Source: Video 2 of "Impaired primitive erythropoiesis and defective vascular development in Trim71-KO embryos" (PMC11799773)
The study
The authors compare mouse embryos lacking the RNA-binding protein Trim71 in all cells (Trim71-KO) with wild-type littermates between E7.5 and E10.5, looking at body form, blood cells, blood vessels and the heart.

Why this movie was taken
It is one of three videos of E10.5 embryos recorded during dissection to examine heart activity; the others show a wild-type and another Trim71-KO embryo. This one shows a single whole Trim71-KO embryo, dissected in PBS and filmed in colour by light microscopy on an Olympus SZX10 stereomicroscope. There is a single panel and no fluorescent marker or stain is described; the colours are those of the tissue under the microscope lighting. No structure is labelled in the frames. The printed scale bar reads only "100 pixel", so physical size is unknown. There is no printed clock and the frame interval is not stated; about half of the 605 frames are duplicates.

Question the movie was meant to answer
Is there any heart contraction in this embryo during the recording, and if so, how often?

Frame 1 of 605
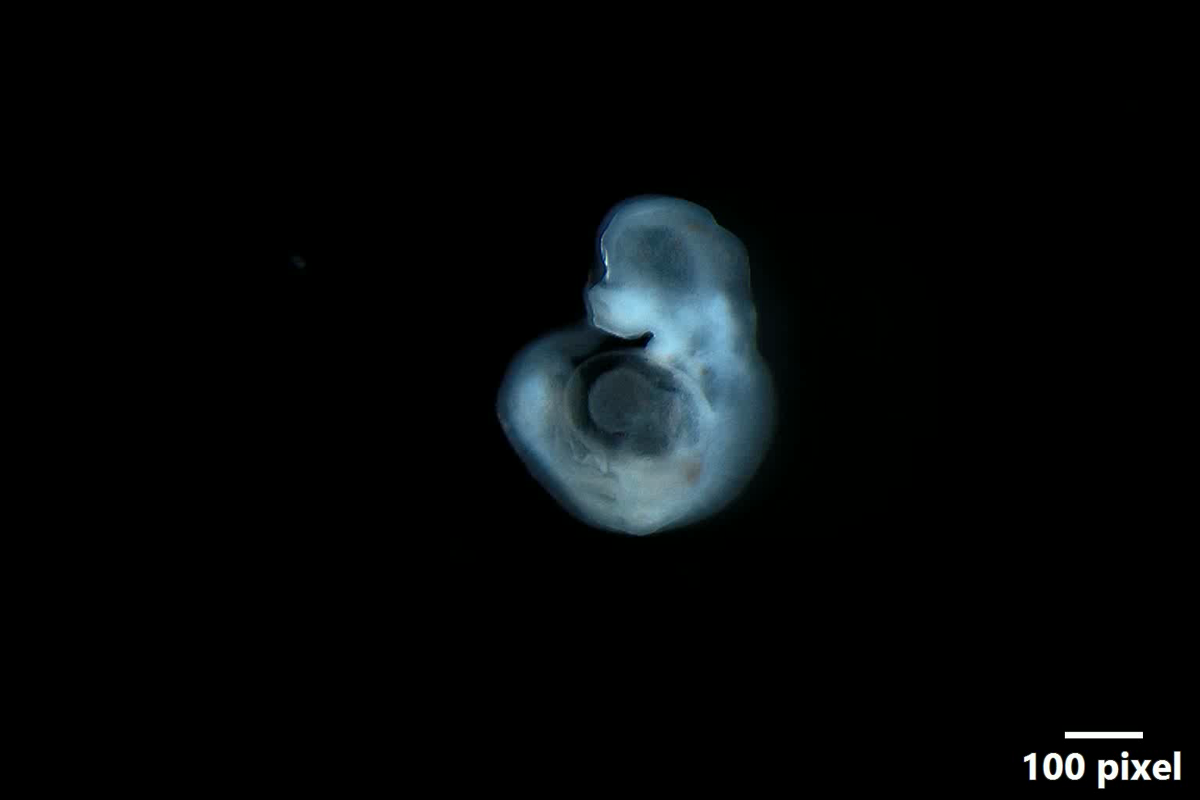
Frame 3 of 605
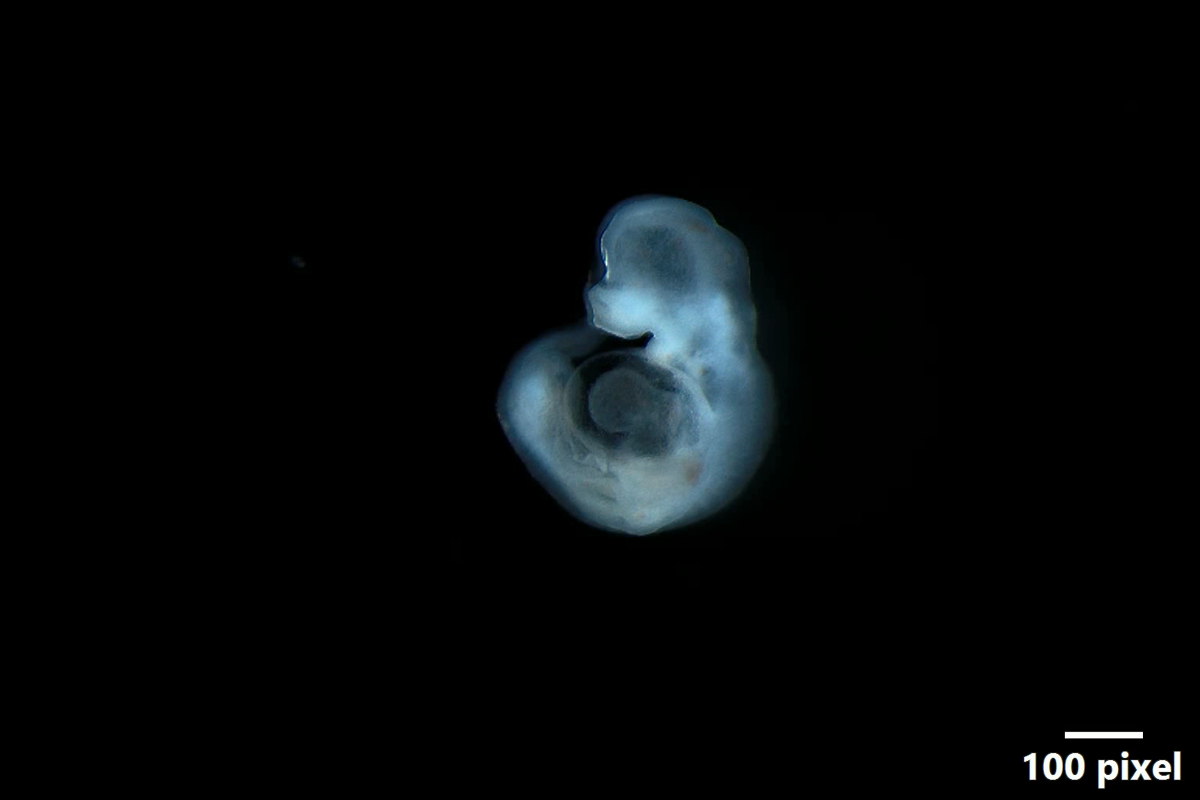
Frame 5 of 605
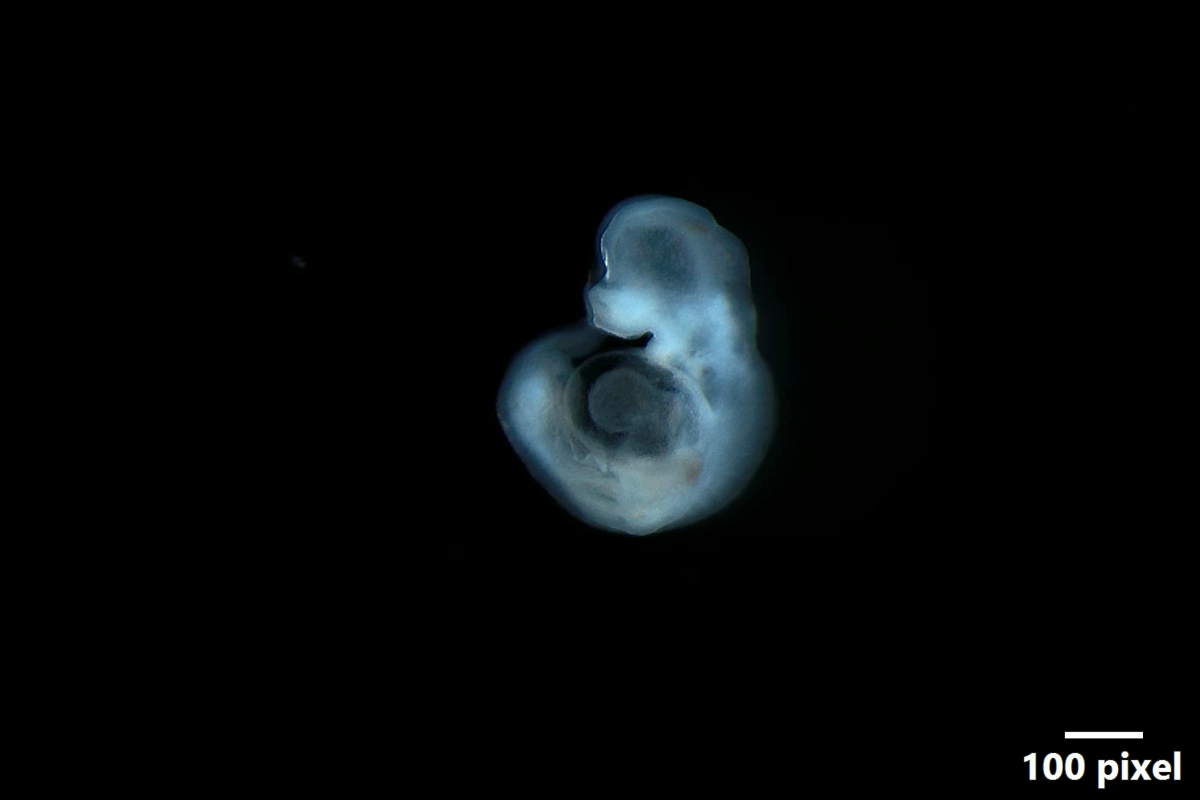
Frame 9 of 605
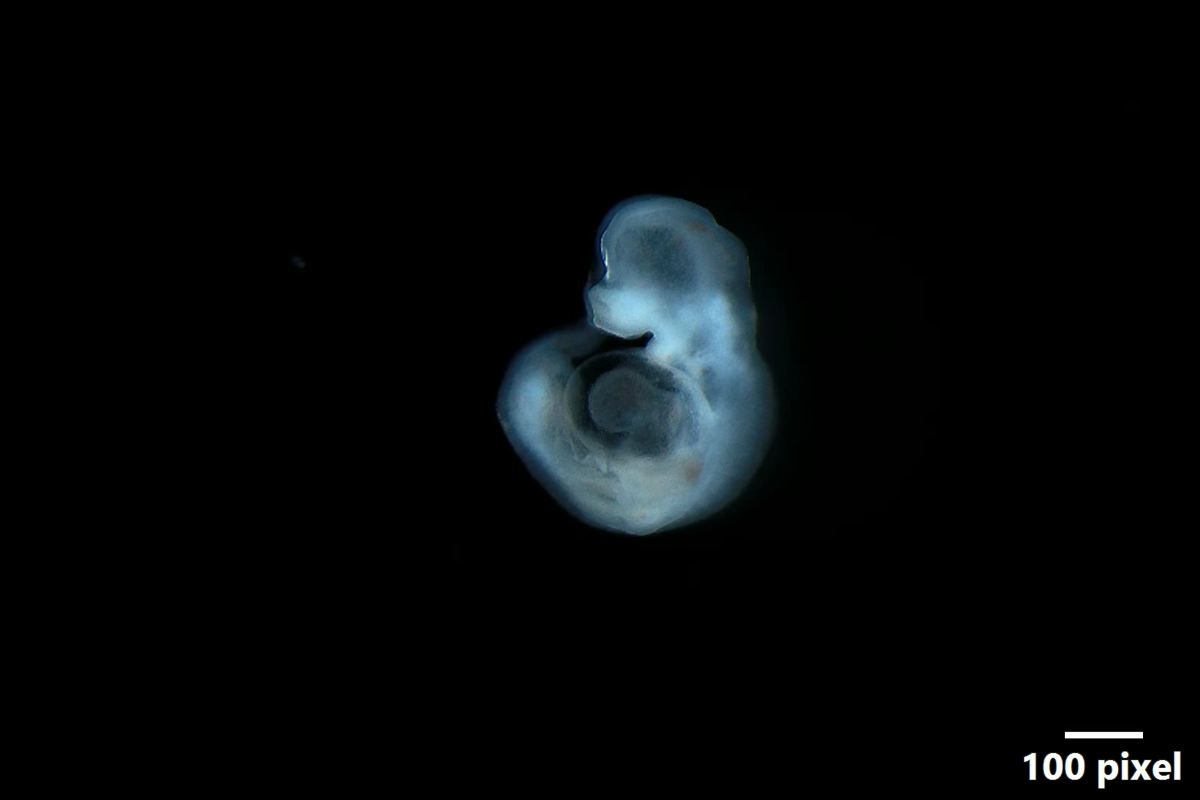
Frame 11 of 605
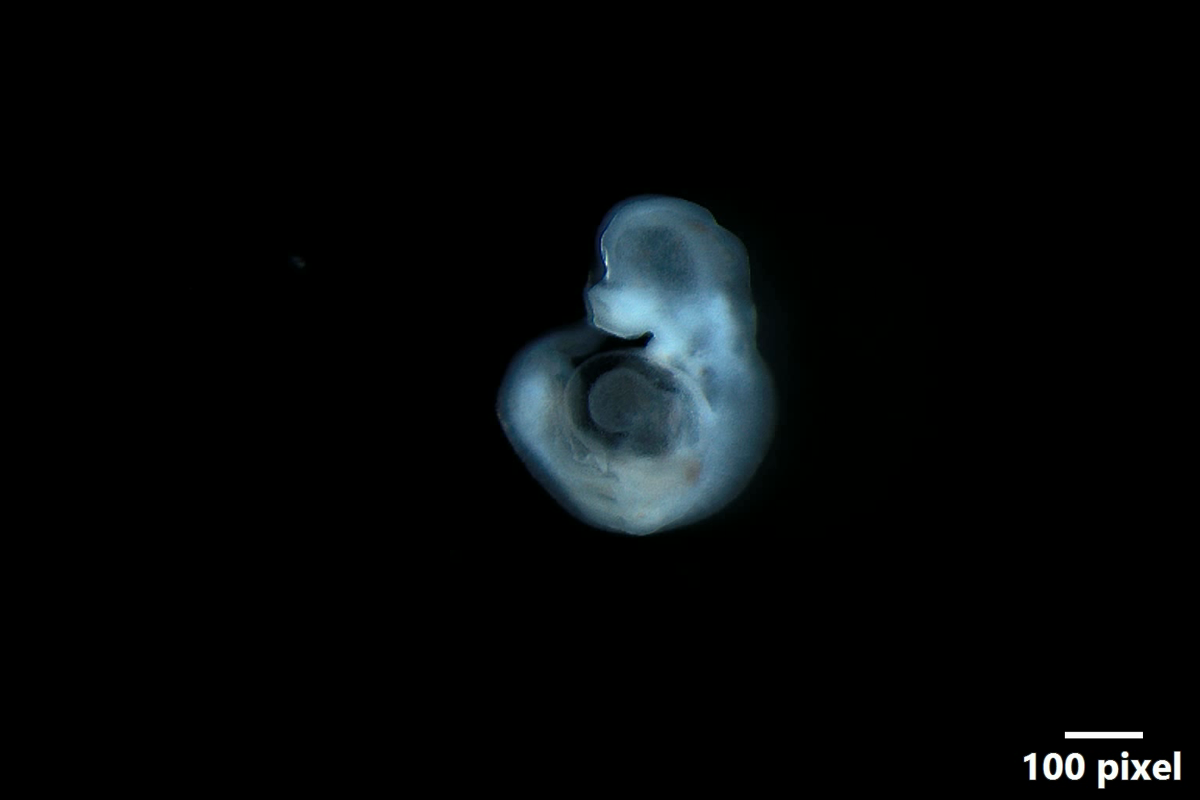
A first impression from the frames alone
A formed heart chamber stays silent throughout filming, without visible contracture. The frames show a rounded chamber with a stable groove and outline. The notes record zero beats in about 300 distinct exposures, while the other two embryos in the series beat. The chamber neither clenches nor collapses. A morphologically formed but silent heart suggests that chamber formation and pumping have separated in this embryo. The cause is open: a pacemaker that does not fire, failed calcium handling or contraction, loss of viability, or a rhythm slower than the recording. It is unexplained why one mutant heart is silent and another beats slowly.

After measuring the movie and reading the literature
A mutant mouse heart formed but not beating
In this one filmed mouse embryo lacking Trim71, a well-shaped heart chamber shows no beat during the clip, as the authors themselves report, while the same measurement finds beats in their normal embryo and in a second mutant; the film cannot tell why it is silent.

Tests that could say why this heart is silent, a longer timed clip, warming, pacing, calcium and viability, cannot be run on these files. What follows establishes silence, not cause.

A mouse embryo at E10.5 should have a looped heart beating steadily. In this Trim71 mutant the chamber is there, rounded and grooved, and makes no detectable beat: none in 303 decoded frames of one movie. The same measure finds four contractions in the wild type and three in the second mutant. Real contractions displace tissue by about 1.5 pixels in the wild type and 8.5 in the beating mutant; here displacement stays at or below 0.15 pixel, no more than resting tissue in the controls. Artificial movement of 0.3 pixel across the whole chamber is always found. The test is weaker behind the chamber: a lobe movement of 0.3 pixel is mostly missed, 0.5 found in 70% and 1 pixel always, so a tiny twitch there is not excluded.

Some things move. The embryo drifts one to two pixels, a fold below the chamber slowly changes shape, and there are small jolts near frames 57 and 460, the strongest events in the heart region. They appear as shifts of the whole embryo, so I do not call them beats. Chamber size is constant within fit error, with no clenching or collapse.

The paper already says this: mutants form a heart, but half at E9.5 and a fifth at E10.5 have no visible beat, and this video is the example (Fig 2E). A referee asked whether heart development is abnormal; the authors left it for later.

The first reader's interpretation is partly right. "Formed but silent" is seen in one embryo. That chamber formation and pumping have separated restates it; whether this heart ever beat is unknown. The one beating mutant contracts strongly but seldom, suggesting rare triggering in that animal; extending this to the silent one is inference. Against simple worsening, silence was less common at E10.5 than E9.5. Wild-type rates near 37 beats a minute and dissection in PBS suggest recording conditions slow every heart and could tip a weak one into arrest. Handling alone does not explain why no scored wild type was silent. A dying embryo, or a rhythm slower than the clip, remains possible.

Mutants without a heartbeat are a known kind, Ncx1 knockouts for example. The Trim71 reporter is absent from the cardiac sac at E9.5 and Tie2Cre mutants all beat (Fig 5F); both fit an early origin without proving it. The observation is sound and the authors' own; only its cause is open.

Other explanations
1. Embryo dying or recently dead at dissection. For: pale, retarded genotype, lethality around this stage; only passive drift seen. Against: crisp outlines, no visible breakdown. No viability test. About 20%.
2. Rhythm slower than the clip. For: frame rate unknown; the paper's criterion is over 60 s without contractility, and if V3 runs near the 12 bpm of Fig 2F (about 100 frames per beat) this clip lasts only about half a minute (inference). Against: 605 frames span 5 to 6 of V3's intervals at a shared nominal rate (assumed). About 12%; overlaps the main explanation.
3. Pure handling effect (cold, PBS). For: low wild-type rates. Against: 0% of scored wild types were silent (Fig 2E) and all Tie2Cre mutants and controls beat (Fig 5F). As sole cause about 8%.
4. Beat hidden by noise, compression or skipped frames. Against: injections and both controls; control beats last many frames. A twitch under 0.5 px in the lobe behind the chamber is not excluded. Under 5%.
5. Contracture. Against: rounded chamber of constant size; no earlier beating state for comparison. About 5%.

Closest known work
Nearest: PMC11799773 (source; opened). Same embryo, same finding, counted across embryos. Left as new: only the sub-pixel limit on movement and constant chamber size, a quantification and not a discovery.
PMC4382986 (opened, passages): Lin41/Trim71 gene-trap mutants stop around E9.5; reporter staining spares the primordial cardiac sac at E9.5 and the authors suspect the placenta, not the heart. No heartbeat result in the passages read; it speaks against a late role of Trim71 in the heart itself.
PMC5607254 (opened, passages): Ncx1 knockouts never develop a heartbeat or flow. Same kind; different gene, always silent.
PMC5059139 (opened, passages): blocking calcium release (RyR plus IP3R) stops looped hearts, so form and beating can part. Differs: drugs.
PMC11813223 (opened, passages): Tnnt2 loss or drugs slow or block the E9.5 heartbeat. Differs: induced.
PMC5789885, PMC10622880 (abstract openings only, not opened): Eomes dose or timing matters for cardiac mesoderm; a lead only.

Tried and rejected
- Small rises in frame difference near frames 57-63 and 411-421, checked as possible single beats. 57-63 is among the top events in the block test, as is 455-467; both show as whole-embryo shifts up to about 0.12 px. 411-421 is at noise level (2.3-3.1, median 2.8).
- PC1 'periods' of 25-34 frames in the main heart box: 2.8% of variance, treated as noise and drift.
- Higher relative flicker over the heart: largely disappears when brightness is matched; a 4-5% excess remains in one brightness bin.
- Block-wise displacement: noise 0.04-0.66 px per block, so weak evidence alone; heart blocks were not unusual.
- First crops cut off part of the heart; later measurements replaced them. One control run ran out of memory and was redone.

